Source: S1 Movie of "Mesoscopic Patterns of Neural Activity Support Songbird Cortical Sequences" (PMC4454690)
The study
The authors record from HVC, a premotor nucleus required for song, in freely behaving adult male zebra finches. They use calcium imaging and, in other birds, multi-channel electrodes, to ask how neural activity is organised in space and time during song.

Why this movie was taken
It is the example of raw calcium imaging during one complete song bout. HVC was injected at four sites with lentivirus carrying the calcium indicator GCaMP6s (brighter when calcium rises) under an RSV promoter, which the authors report labels projection neurons, not interneurons or glia; infection was sparse. A miniature fluorescence microscope fixed to the head films the surface of HVC at one focus, in one colour, shown in grey. Songs in the imaging experiments were directed, with a female present. Blood vessels are also visible in the paper's mean image of such a field. Single panel; playback is stated as real time, 22 frames per second; the file contains many repeated frames. No clock, scale bar or song marker is visible in the first and last frames, so song onset is unknown.

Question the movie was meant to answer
Does fluorescence of labelled HVC cells change during a song bout, and if so where, when and for how long?

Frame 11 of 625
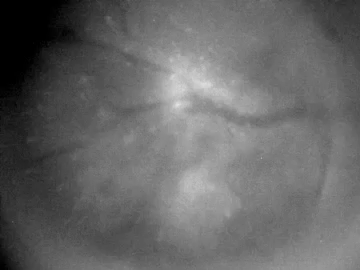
HVC is a premotor nucleus near the dorsal surface of the songbird forebrain, and here we look down on it in a male zebra finch. Its projection neurons send song timing commands to RA, the motor output nucleus, and a parallel signal to Area X in the basal ganglia. From other recordings, an RA-projecting cell typically fires one burst of about 10 ms at a fixed moment in each motif, while X-projecting cells burst one to several times; local interneurons, unlabelled here, fire far more continuously. When a labelled cell bursts, calcium enters through voltage-gated channels and GCaMP6s brightens. The indicator decays over hundreds of milliseconds or more, so its glow should far outlast the spikes. The experiment asks which cells light up during song, when, and whether neighbours do so together.

In this frame, vessels cross the tissue as dark branching bands, probably because haemoglobin absorbs the light. The labelled tissue glows in two broad patches, one along the main vessel and another below it, with small soma-sized spots around them. These patches probably combine dense infection, resting indicator and out-of-focus cells and processes. One frame cannot separate resting brightness from activity, so it serves as a reference, not proof of silence before song.

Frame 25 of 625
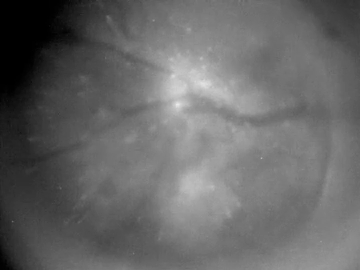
The labelled projection neurons stay close to a steady baseline over this interval, with no clear calcium transient. The two glowing patches keep their shape and brightness relative to the surrounding tissue. Soma-sized spots look crisper across the whole field at once, which fits the video compression settling better than cells firing together.

GCaMP6s usually takes one to a few hundred milliseconds to brighten and longer to fade, so a strong burst in a well-focused cell should have begun to show here. A weak or out-of-focus response could still be missed. The steadiness makes it more likely that much of the patch glow is resting indicator in densely infected tissue. RA-projecting cells were long thought nearly silent outside song, but calcium imaging has found some of them active in the seconds before and after singing (PMC6592689), so this calm would fit a bird that is not yet close to singing. Without sound that is a guess. The vessels also hold their positions, so the brain is barely moving under the lens and this stretch can serve as a baseline.

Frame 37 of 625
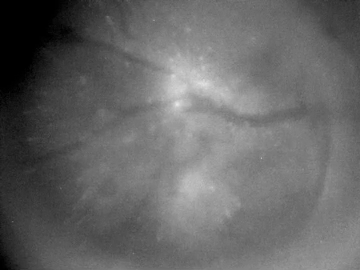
The labelled projection neurons remain near baseline, and none clearly begins to fire. Above the main vessel, away from the dense patch, a faint soma-sized spot looks sharper in the last few frames. It was already faintly present at the start of the movie, though, and it only wavers with the grain. A burst reported by GCaMP6s should instead rise sharply and then fade over a few hundred milliseconds. The spot is therefore probably a labelled cell or process at rest, seen more or less clearly as the compression changes. The spots closest to it do not brighten either, so there is no sign of neighbours being recruited together.

The two infected patches keep their glow and the vessels stay in place. Many other small spots soften together as grain returns across the field, which supports the earlier reading that their crispness came from compression. Whether the bird has started singing still cannot be told.

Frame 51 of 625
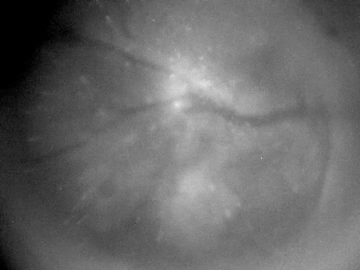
One labelled projection neuron has probably fired, the first in this movie. Near the vessel that curves along the far side of the field, well away from the dense patches, a soma-sized glow rises within about 0.2 s, near 2.0 s into the movie. It stays in place and has begun to dim by the end. A local rise that is faster than its fall fits a spike burst opening calcium channels, with GCaMP6s then lagging behind as calcium is cleared. The glow is weak and hazy around its core, so the cell probably lies slightly out of focus, with its light scattered into a blur wider than a soma.

The spot above the main vessel does not brighten, so it remains better read as resting label. The main vessel stays put and no other cell rises with the new glow, which makes a focus shift an unlikely cause. Neither dense patch clearly brightens, so there is no evidence of broad recruitment or song onset. A lone burst like this could precede song or be unrelated to it.

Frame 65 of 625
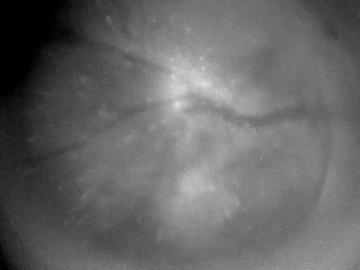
A second labelled projection neuron has probably fired. Between the lower infected patch and the vessel curving along the far side, tissue that was even at the start gains a soma-sized spot with a soft halo around the middle of the interval. It appears within about 0.1 s, stays in place and loses half its brightness in roughly 0.3 s. Spikes opening calcium channels, followed by GCaMP6s brightening, would explain this sharp local onset and slower fade, and the halo suggests a cell slightly out of focus. The small size of the event suggests a short burst or a cell away from the focal plane.

The cell by the curved vessel, which brightened in the previous interval, fades to baseline over the same period. That is how a single transient should end as calcium is pumped out. The two cells are separate and fire about 0.6 s apart. Both patches show no matching rise, and the vessels hold position, so movement is an unlikely cause. A cell on the opposite side of the field may brighten faintly with the second one, but too weakly to count. Two isolated bursts cannot establish that song has begun.

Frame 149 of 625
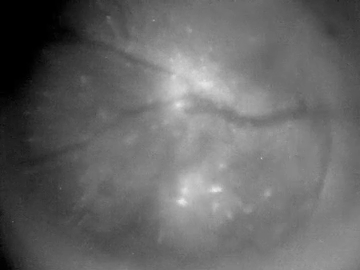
Several labelled projection neurons are now clearly firing, and some do so repeatedly. The cell between the lower patch and the curved vessel flares near 3.5 s together with a soma beside a vessel on the opposite side of the field, and both fade over the next second. A cell near the lower patch's centre then brightens sharply, a neighbour joins it briefly, and both dim almost to baseline. The central cell lights again at about 6 s and soon a second time. By the end a cell on the patch edge away from the curved vessel and several others in and around the patch are lit too.

Each sharp flash probably reports a spike burst, with GCaMP6s outlasting it. Two somas that far apart brightening together suggests shared input, not spread between neighbours. Return by the central cell would fit repeated vocal elements such as introductory notes or calls, but activity also builds in some RA-projecting cells in the seconds before singing (PMC6592689), so sound would be needed. The first cell is the one that flashed weakly in the previous interval, so that event now looks like real firing. The upper patch shows no flashes. A few cells brighten slowly near the end as vessel contrast weakens slightly, and there a small focus change could contribute.

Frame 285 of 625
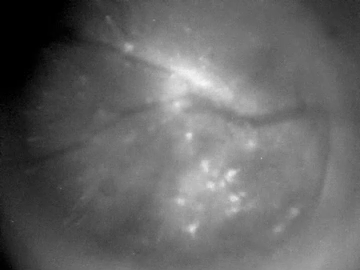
HVC has moved from scattered flashes to ordered rounds of activity across many labelled projection neurons, as expected if the bird is now singing. For about 2 s the central cell of the lower patch and a few neighbours flash every 0.5 to 0.75 s. Then, near 9 s, a cell at the patch margin away from the curved vessel and a small outlying soma beyond it lead the first round. Cells toward the curved vessel follow within about 0.1 s. About 0.6 s after the leader, a tight group in the patch's upper part glows together with a soma below the main vessel and another far away at the outer end of the upper patch. All dim within about a second, the central cell relights, and near 11 s the same margin cell leads a second round in the same order. This time the upper group and the two distant somas burst twice, about 0.7 s apart, before fading. The edge cell near the margin stays bright through both rounds.

The repeat of the same order fits a repeating motif, though without sound the match is a guess. The central cell falls quiet within each round, so it may belong to introductory or linking notes. The two distant somas brighten almost in step, so recruitment is not only local. The upper patch has slowly brightened into a streak without flashing with the rounds, which could reflect out-of-focus calcium or a small focus drift.

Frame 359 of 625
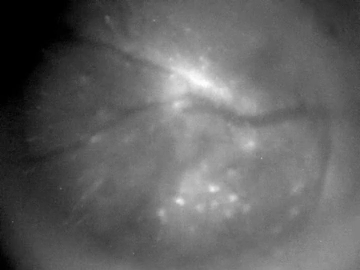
HVC is running through a repeated sequence, with the same labelled projection neurons firing in nearly the same order. The edge and central cells of the lower patch glow first, then near 14 s the cell at the patch's far margin lights again as the leader. Cells toward the curved vessel follow within about 0.1 s. About 0.6 s after the leader the patch's upper group lights along with the soma below the main vessel and the one at the outer end of the upper patch, once each this time. These dim, the edge and central cells brighten again, and by the end the margin cell and the cells toward the curved vessel have returned. Each cell keeps its delay from the leader to within about 0.2 s of the earlier rounds, which strengthens the case for a repeating song motif, though sound is still needed.

Distant somas joining the upper group suggest that shared input, not distance alone, sets the timing. Local interneurons might gate such common windows, but that is a guess, and scattered light can exaggerate clustering. The upper streak stays steady while cells cycle, so resting or out-of-focus indicator now seems likelier than sustained firing.

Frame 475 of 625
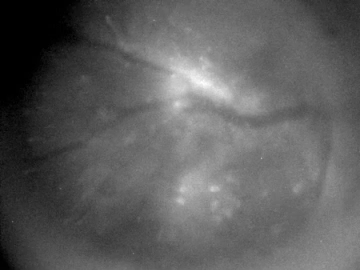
HVC completes another full round, then a shortened one, and then drops to a small set of bursts, so the song is probably breaking off. The round already under way recruits the upper group, the soma below the main vessel and the one at the outer end of the upper patch, as before. After the edge and central cells have flashed, the margin cell leads a further round near 18.6 s. This one recruits the cells toward the curved vessel and a cell at the patch's lower margin, but the two distant somas stay dark and the upper group barely responds. The sequence therefore stops about where its second half should begin.

As these cells fade, the outlying cell toward the curved vessel glows. The edge and central cells and their neighbours then flash at about 20 s and again at 21 s, yet no round follows within this interval. Between those flashes the outlying cell relights in step with the soma beside a vessel on the opposite side of the field, the same distant pair that flashed together before the rounds began. The central set fires before rounds and now without one, which would fit introductory notes that fail to lead into a motif. Birds with disrupted thalamic input to HVC do this often (PMC12247668), though here it is unproven without sound. The gaps between flashes show that GCaMP6s decay has not erased the pauses between bursts.

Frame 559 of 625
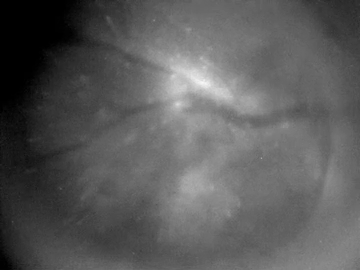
HVC falls nearly silent, so the bird has probably finished its song or entered a longer pause than before. In the lower patch, the edge and central cells lose their glow over about a second, as expected when bursts stop and calcium is cleared with GCaMP6s lagging behind. A few cells still fire near the start. A soma under the main vessel, toward the curved vessel, flashes at about 22 s, as does a cell on the lower patch's margin. The cell beside the curved vessel brightens again and fades slowest, until about 24.5 s. The smaller burst set in my last note therefore looks more like the tail of the bout than a link to another motif.

The lower patch keeps its diffuse glow without bright somas, which supports resting indicator as its background. Its glow is about a tenth below its starting level, much like the tissue around it, so bleaching or drift is likelier than a loss of calcium alone. Near 25 s the soma under the main vessel fires once more, alone, and has partly faded by the end. This cell also flashed between and after rounds earlier and is separate from the distant soma that joined the rounds, so it may belong to moments outside the motif, such as calls or post-song activity. Without sound neither can be confirmed.

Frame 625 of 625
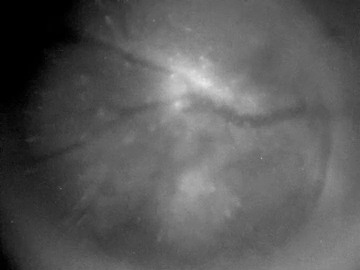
HVC stays quiet for the roughly three seconds that end the movie, which strengthens the reading that the song bout is over. The soma under the main vessel loses the last of its glow within about a second and does not relight, as expected when one burst ends, pumps clear the calcium and GCaMP6s releases it. In the lower patch, the edge, central and margin cells that cycled during the presumed song show no new transient, and neither does the outlying cell beyond it, leaving the diffuse glow of resting indicator. Labelled cells may still fire single spikes too weak to detect, and unlabelled interneurons are invisible here.

The upper streak continues to dim by a few per cent and nearly returns to its brightness at the start of the movie. It rose slowly before and during the rounds, peaked late in them and has fallen ever since, with no sharp steps. A build-up and slow clearance of calcium in out-of-focus cells and processes could do this, and so could a slow focus drift or a change in blood volume beside it. The vessels keep their position and contrast over this interval, so a sudden focus change as the bird settles is not needed.

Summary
HVC projection neurons time song by firing brief bursts. Calcium enters with each burst and GCaMP6s glows well after it. Times assume 22 frames per second.

Labelled cells stayed at baseline until about 2 s, when one cell near the curved vessel flashed alone, followed by another at 2.7 s. Two somas on opposite sides of the field then flared together near 3.5 s. From 4.8 s a central set in the lower patch flashed repeatedly. Five ordered rounds followed, starting near 9.0, 11.0, 13.8, 16.0 and 18.6 s, that is, 2.1 to 2.7 s apart. A cell at the patch margin and a small outlying soma led each round, cells toward the curved vessel followed within 0.1 s, and the patch's upper group joined 0.6 s later with two distant somas. The fifth round stopped before that last step.

The central set flashed at about 20 and 21 s without a further round. All was quiet by 24.5 s except for one soma under the main vessel near 25 s. This fits approach, song and ending, probably paced by shared input, but without sound the match to song is inferred.

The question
The movie answers it partly. Fluorescence clearly changes: individual cells brighten and fade while the vessels stay in place to within half a pixel. Most active cells lie in and around the lower patch and toward the curved vessel, but strong ones also lie below the main vessel, at the outer end of the upper patch and on the opposite side of the field. Ordered rounds span about 9 to 19.5 s, with scattered flashes from 2 to 25 s. Isolated transients lose half their height in 0.3 to 0.55 s and rounds last about 1 to 2 s. Both include indicator decay, so spike durations are unknown. Timing relative to song cannot be settled without sound.

Clustering is not established here. Only the closest pairs, within about two somas of each other, fired more alike than average, and scattered light can produce that. Across the field, similarity of burst timing did not fall with distance. Correlations that fall with distance have been reported in HVC of anaesthetised finches (PMC3849147). The field also dimmed slowly, by up to a fifth, probably from bleaching or drift.

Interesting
1. Recruitment order is very reproducible. Cells kept their delay from the round's leader to within about 0.2 s, and the rank order agreed between every pair of rounds (correlations of 0.93 or more). Some cells peak again 0.5 to 0.9 s later, close to a motif length, so a round may hold more than one motif, or such cells may burst more than once per motif, as X-projecting cells do (PMC12677902). High confidence in the order, low in what a round is. Test: align to simultaneous audio.

2. A group of cells may mark continuation. The soma below the main vessel, the one at the outer end of the upper patch and the patch's upper group fire once in rounds one, three and four, twice in the long second round, and hardly or not at all in the short fifth. A cell toward the curved vessel peaks once more than they do in each round. They could encode a late syllable missing from a cut-short last motif, or a link between motifs. High confidence in the pattern within this bout, low in its meaning. Test: compare many bouts with differing motif numbers and endings.

3. The central set alternates with the rounds. It flashes several times before the first round and within a second before each later one, then fades during most rounds, and its last two flashes lead to none. Introductory notes or preparatory activity, known in RA-projecting cells (PMC6592689), are both possible. The edge cell joins this set but also stays lit through the rounds. Moderate confidence. Test: image introductory notes and calls separately, with retrograde labelling of RA- and X-projecting cells.

